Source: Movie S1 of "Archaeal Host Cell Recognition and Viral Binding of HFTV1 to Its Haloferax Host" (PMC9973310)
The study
The authors use the tailed virus HFTV1 and its host, the salt-loving archaeon Haloferax gibbonsii LR2-5, to study how a virus recognises, binds and infects an archaeal cell.

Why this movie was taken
It is part of the basic description of the infection, following the same individual cells over time. Wild-type LR2-5 cells from early log growth phase (OD600 of 0.2) were mixed with HFTV1 at a multiplicity of infection of 10 (about ten infectious viruses per cell) and placed on an agarose pad with nutrients in a heated microscope at 45°C. A separate movie shows uninfected cells. This is a single panel in phase contrast, with no fluorescent marker: cells look dark on a grey background. Single virus particles are too small to be seen. One frame every 10 min; the printed clock gives time after infection in hours and minutes, from 01:00 to 16:30. Scale bar 5 µm.

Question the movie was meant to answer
What happens to the cells, in appearance, size and number, over the hours after the virus is added, and when?

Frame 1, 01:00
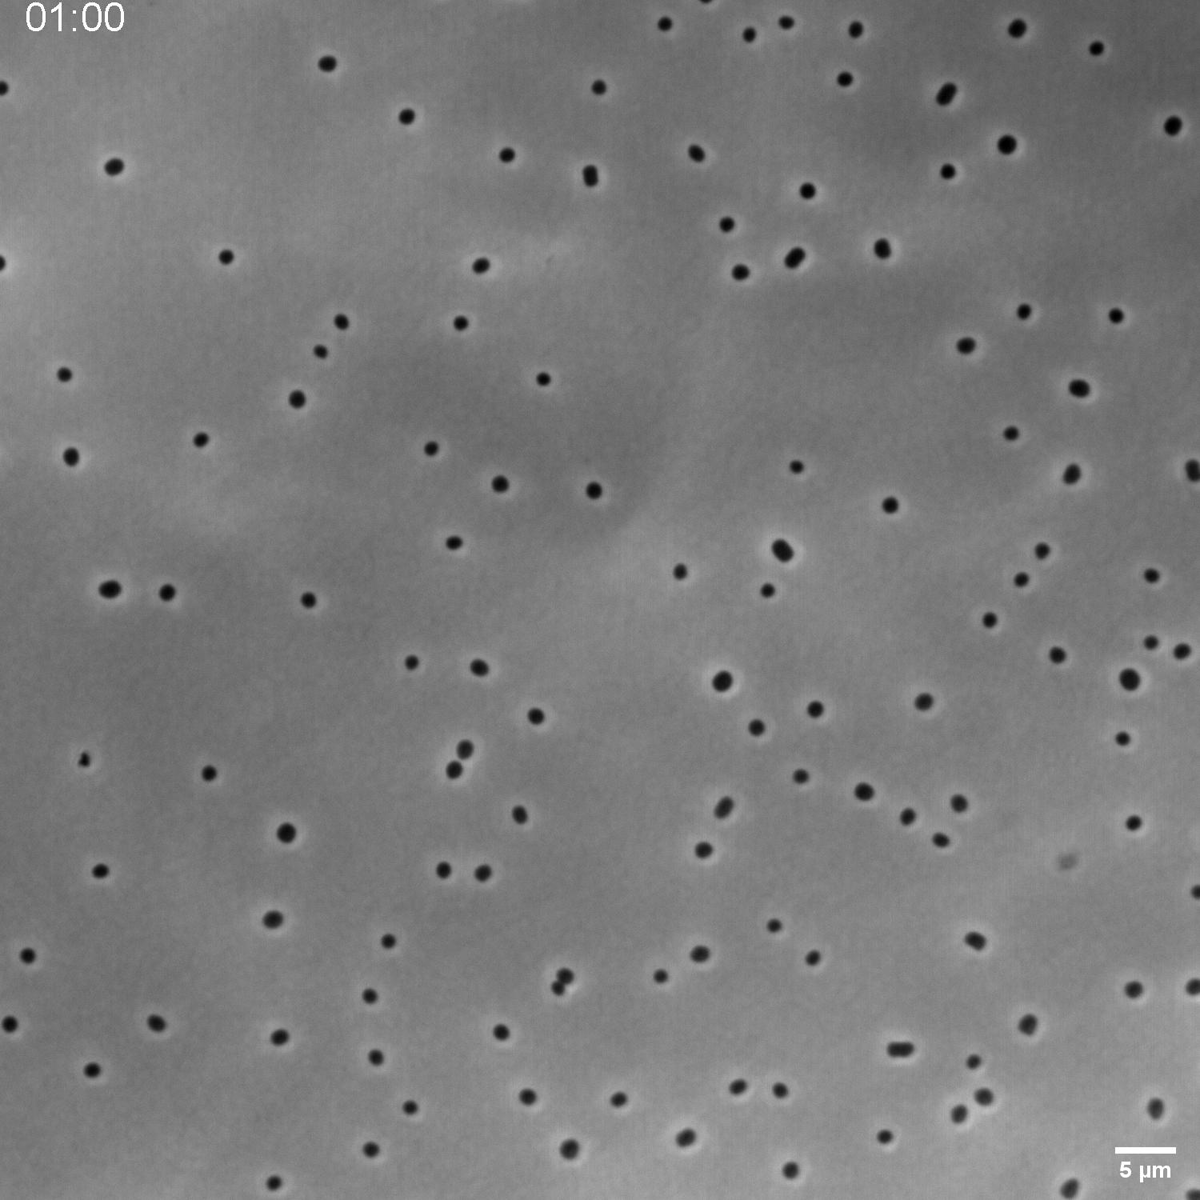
Each dark body is a single *Haloferax gibbonsii* cell, an archaeon that balances its salty surroundings by packing its cytoplasm with salt. That dense interior makes an intact cell dark in phase contrast, so darkness here works as a rough readout of integrity. A single membrane and a glycoprotein S-layer enclose the cell, and work on this system points to the S-layer protein as the surface HFTV1 recognises. A tailed virus must attach, pass its DNA through this envelope and turn the cell's machinery to making virions, which are usually released by lysis. The movie asks whether and when cells stop dividing, change size or burst.

One hour after mixing, nearly all of the hundred or so cells still hold their contents: they are uniformly dark, sharply bounded, round to short-oval and about 1–2 µm across. Most sit alone, and a few are elongated or pinched in the middle, probably caught in division. One pale, blurred body may be a cell that has lost its contents, or one out of focus. At ten viruses per cell most cells have probably been bound already, but adsorption and early virus replication leave no visible mark, so the population looks outwardly healthy.

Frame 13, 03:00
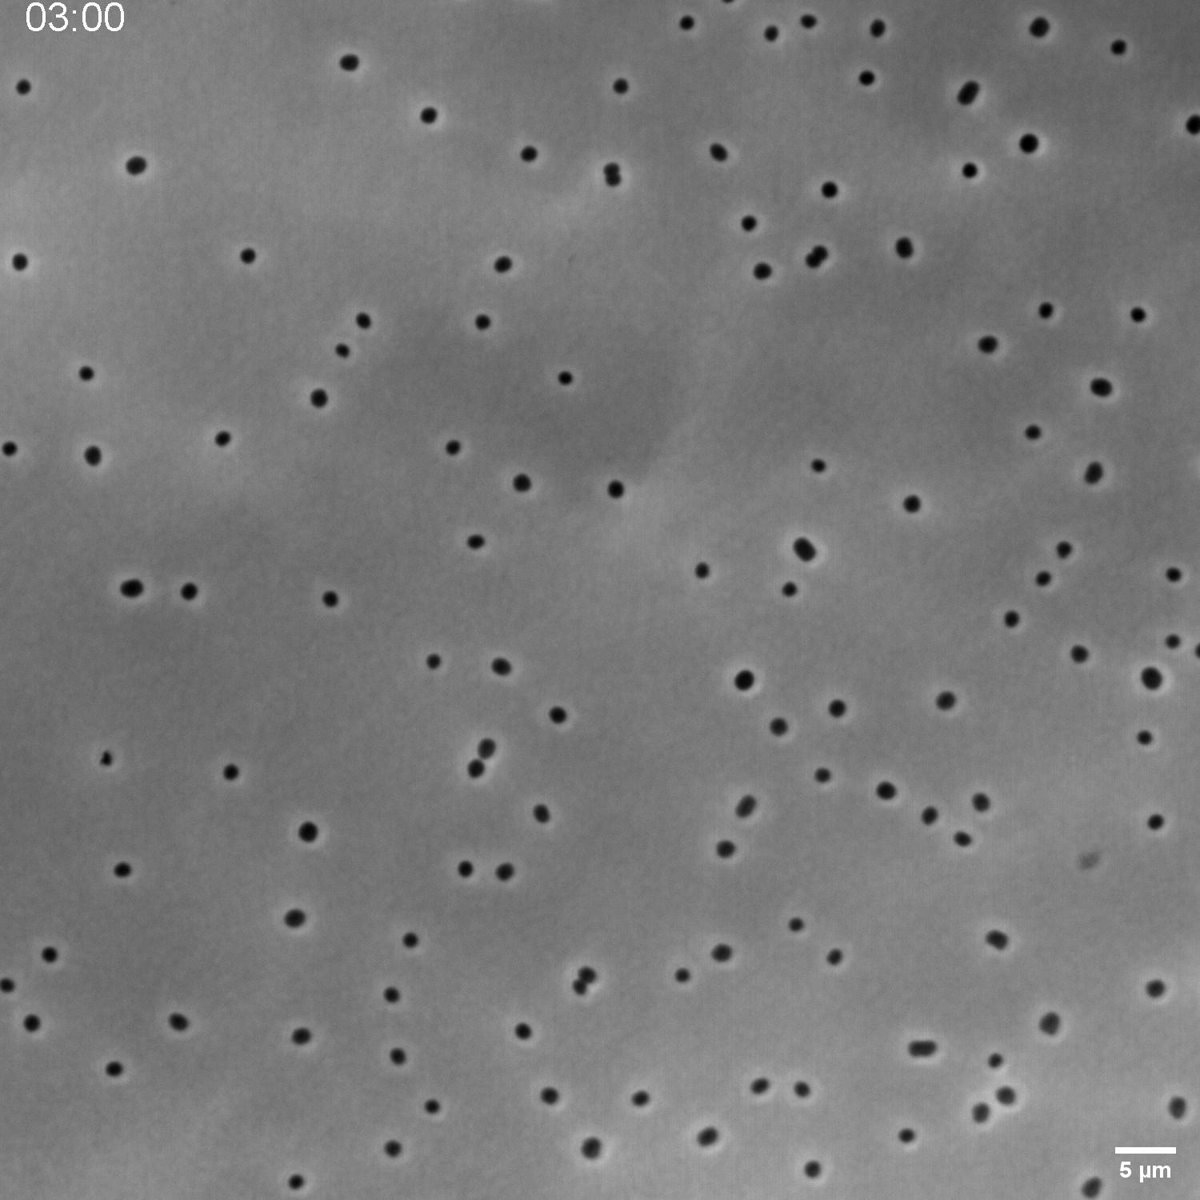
The population grows only very slowly, and the cells keep their envelopes sealed. Over two hours nearly every cell can be matched to itself: it is still single and still dark, and its projected area has risen by only about 6%, so no cell has visibly burst. The exceptions are a few cells that were probably already dividing. Two short ovals have narrowed at the middle into clear two-lobed pairs, gradually over the interval, yet their halves remain together. Division machinery already at mid-cell can apparently still constrict, but hardly any other cell shows a new waist.

In rich liquid medium this strain doubles in about 3.5 h at best (PMC7921747), so the slow start needs explaining. Part of it is probably a lag on the pad, because isolated cells in the uninfected movie have not divided by this time either. Those cells do grow faster, about 14% in area between 02:00 and 03:00 against about 4% here. The virus may therefore already be diverting synthesis into genome copies and virion parts, although the two pads could also differ. The pale body stays pale, so it was probably already damaged or dead at the start.

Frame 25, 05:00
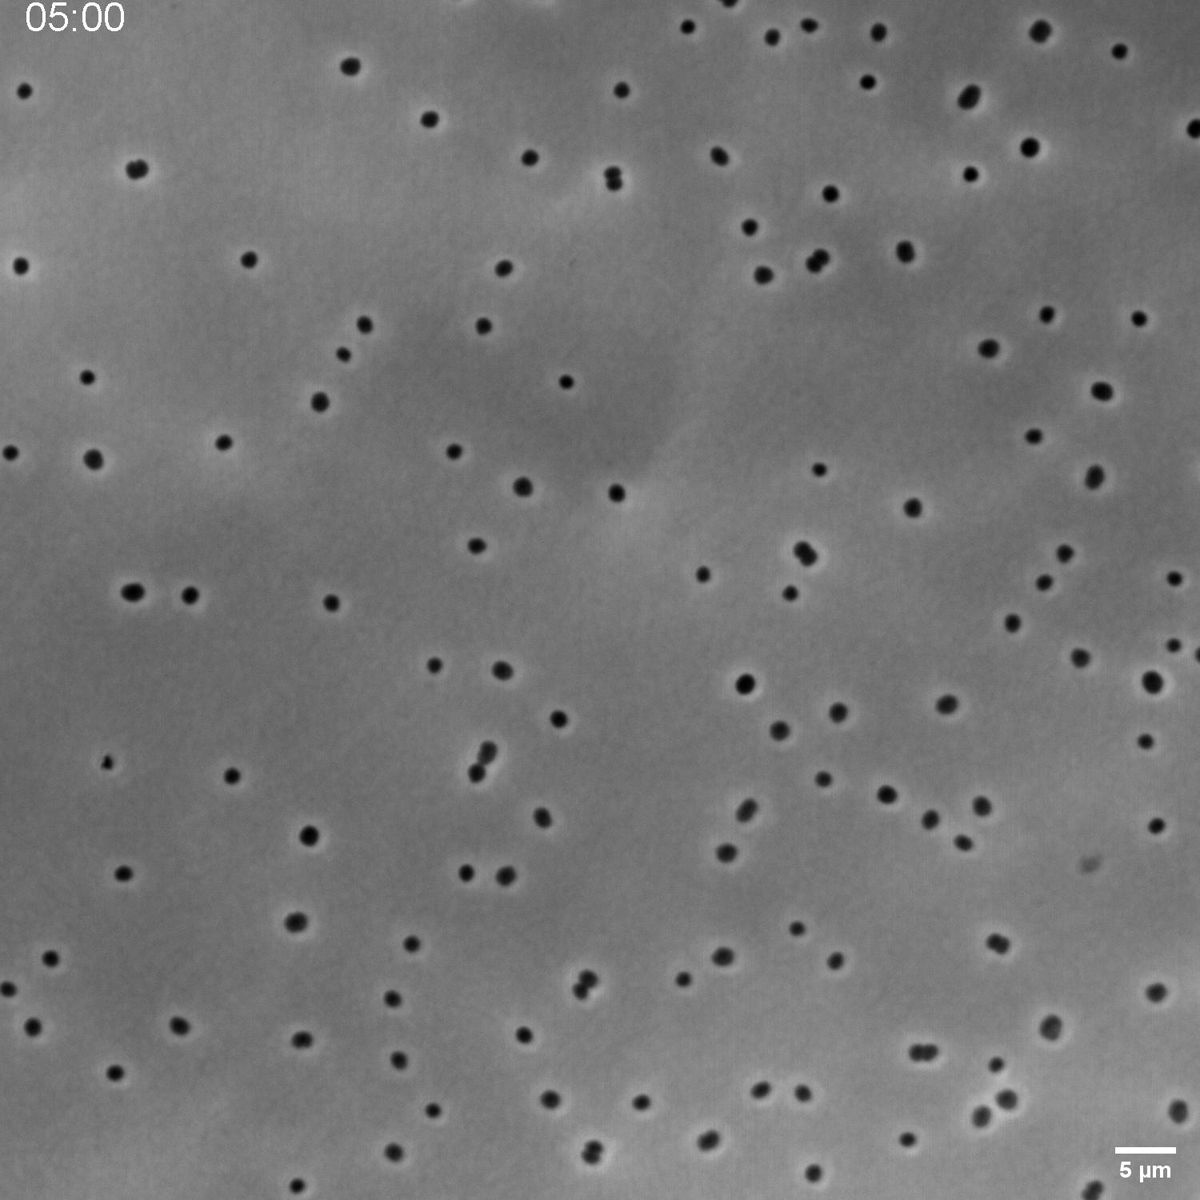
The infected cells stay intact, and slow division continues in a minority: about five of the larger or longer cells, mostly smooth-sided at 03:00, now have a clear waist. A short rod near the scale bar narrows gradually into two lobes, already visible by 04:00, and a broad oval near the centre of the field notches too. None of these pairs has moved apart.

In *Haloferax volcanii*, a relative, division depends on FtsZ and SepF proteins assembled at mid-cell (PMC8187382). Here the larger cells had probably already reached division size, so they can constrict with little new growth. Growth itself is now a little faster but still weak: a typical cell gains about 12% in area over these two hours, whereas isolated uninfected cells gain roughly 40% in the same clock period. A lag on the pad therefore cannot explain all of the slowness, and diversion of synthesis to virus is a likely contributor, though unequal infection or differences between pads remain possible. Every dark cell remains dark, so no lysis is visible at five hours; virions may be accumulating inside, unseen.

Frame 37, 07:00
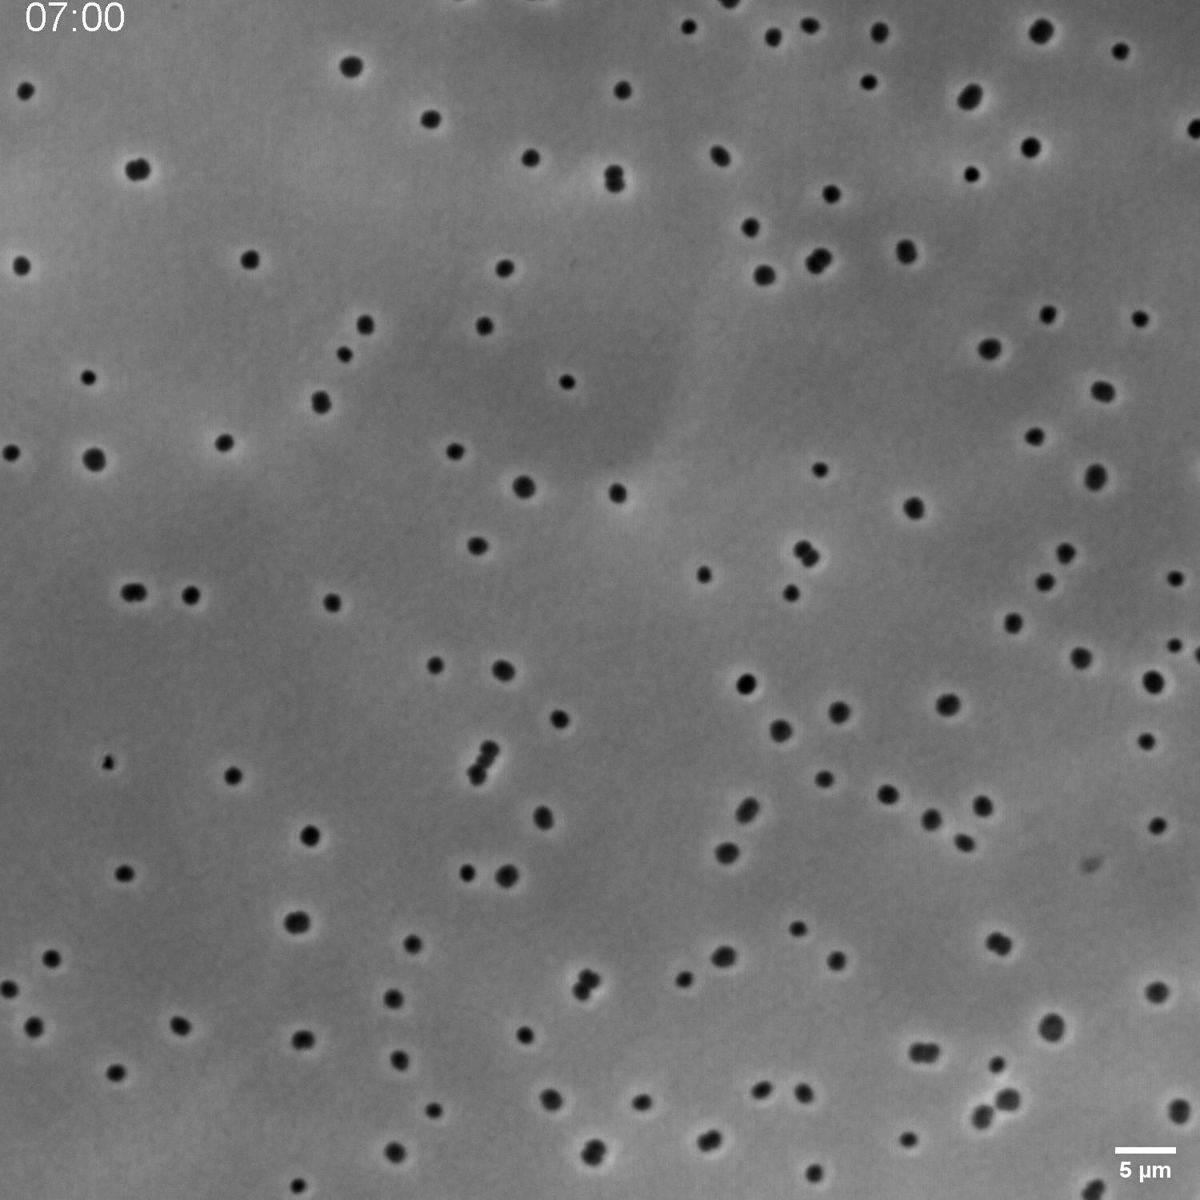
The infected cells are alive enough to grow and constrict, but constriction does not run to completion, and none has lysed by seven hours. The broad oval near the centre of the field is now a distinct two-lobed pair, and a smooth oval far to its left is gaining a waist. Two neighbours that were separate at 01:00 now touch, and the upper one has itself narrowed, making a three-lobed chain. Most waists are deepest around 06:00; by 07:00 several older ones are already shallower. The halves stay together, though with nothing on the pad to pull them apart, contact cannot show whether their cytoplasms have separated.

Most cells keep enlarging as single bodies, with a typical cell gaining about 20% in area over the interval. Envelope and cytoplasm synthesis therefore continue, probably at a reduced rate, because isolated uninfected cells gain about 50% in the same period. The first of those uninfected cells are only now pinching, so the lack of finished divisions here is not yet abnormal. In liquid culture this infection lyses cells at about 5 to 6 h (PMC12542753). Here sustained darkness shows that envelopes still hold, so events on this pad run later.

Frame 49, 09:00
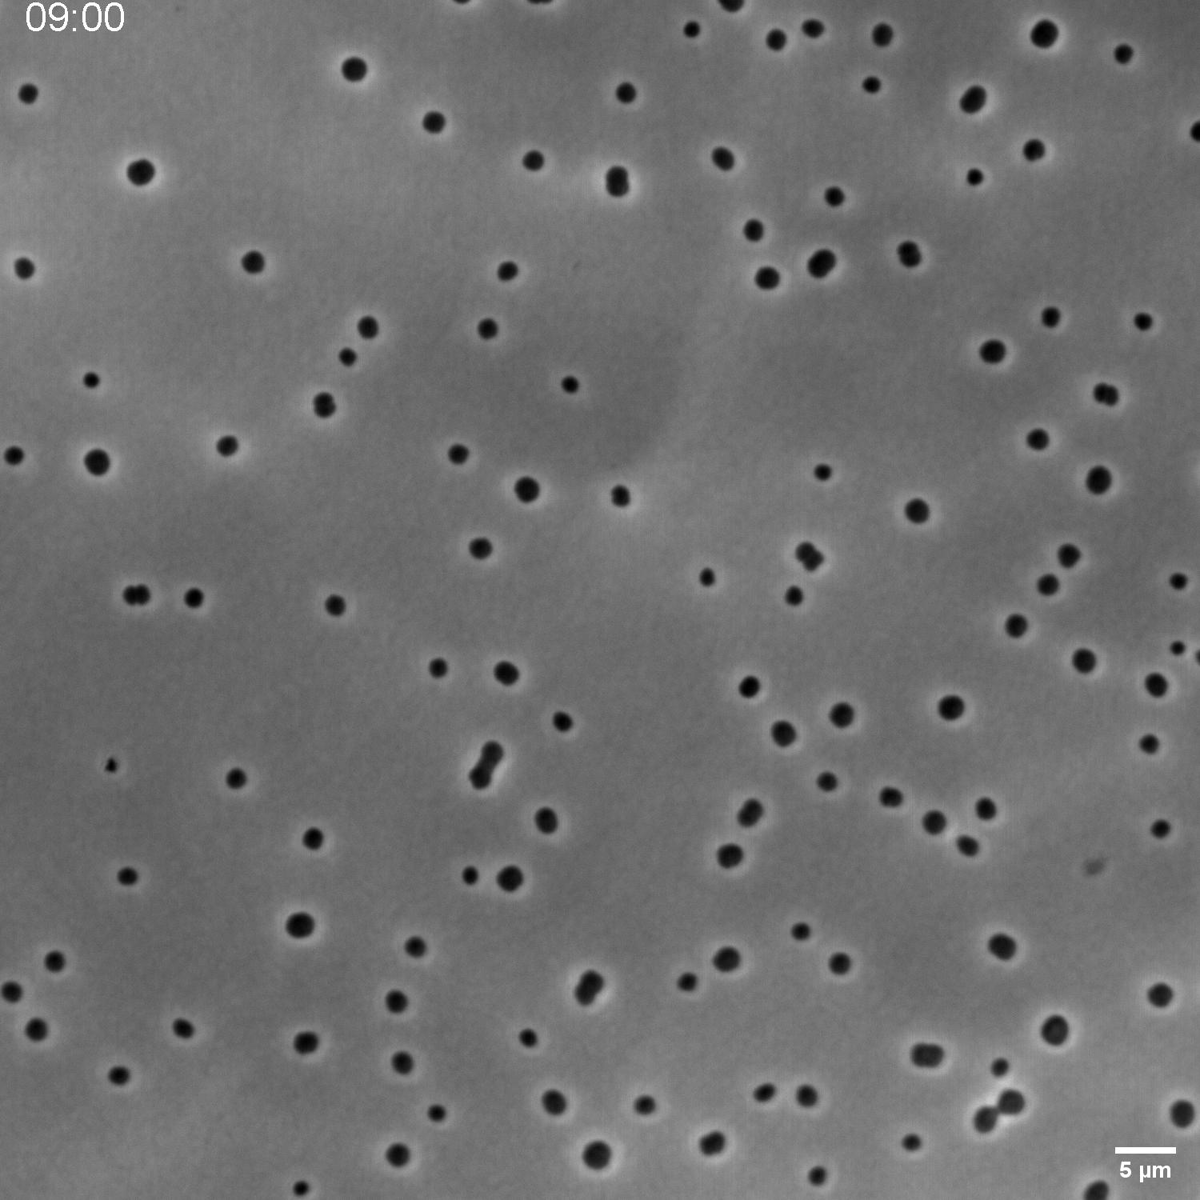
The infected cells are now reversing divisions, while their envelopes still hold. Several two-lobed cells fill in at the waist over tens of minutes: the pair near the upper left edge becomes one large round body, as does one near the bottom, and the notched cell left of the pale body becomes a smooth oval. Both three-lobed chains also thicken at their joints. Isolated uninfected cells at the same clock times go the other way, from a notch to separate daughters.

In single cells the lobes probably still shared cytoplasm, and the neck widened once the FtsZ-based ring or local envelope synthesis could no longer hold it. The upper chain needs another explanation for one of its joints, which lies between two cells that were apart at 01:00 and is now as dark as the bodies. Those cells may be fusing, as *H. volcanii* can (PMC7838353), or only pressing together.

Constriction still begins elsewhere: the far-left oval cuts a sharp cleft and about half a dozen other cells show new, shallower waists, so the division machinery is not simply absent. Cells also gain about 25% in area, so growth continues without division. All dark cells stay dark, so lysis is still not visible.

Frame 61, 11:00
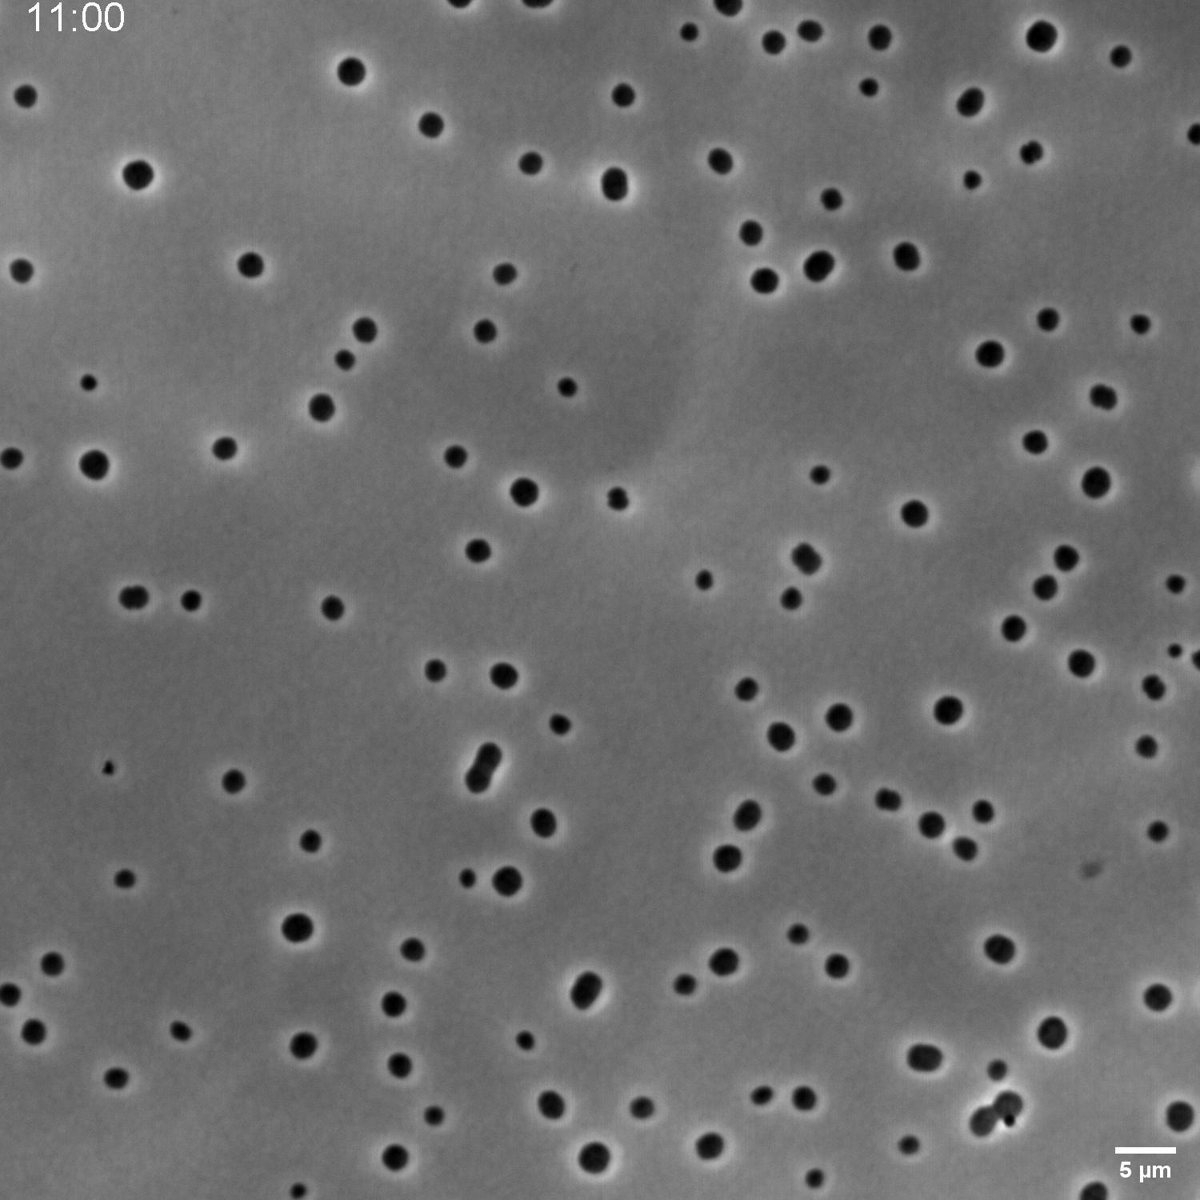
The infected cells keep dissolving their division sites while they enlarge, and one touching pair pushes out the first outgrowth in the field. Waists fill in gradually: the notched cell in the upper left becomes round, the lower three-lobed chain is now a broad oval, and the cleft cell at the far left has a much shallower groove. The upper chain keeps a shallow neck. Constriction has not failed everywhere, since a few slower-growing cells show notches at this time, perhaps because infection is less advanced in them.

A typical cell gains another 25% in area and is now about 1.9 µm across, yet cell number does not rise. Uninfected cells have by this time divided into microcolonies, so the infected cells are growing, at a reduced rate, without completing division. When division is blocked by loss of SepF, *H. volcanii* also enlarges into giant cells (PMC8187382), so a viral block on the division machinery is plausible but unproven.

The pair beside the scale bar began as two separate cells, grew into contact, and from 10:40–10:50 carries a small, very dark knob near their contact. The pair has looked somewhat grey since the start and has not paled, so the knob is probably extruded material and not a sign that the bodies are emptying.

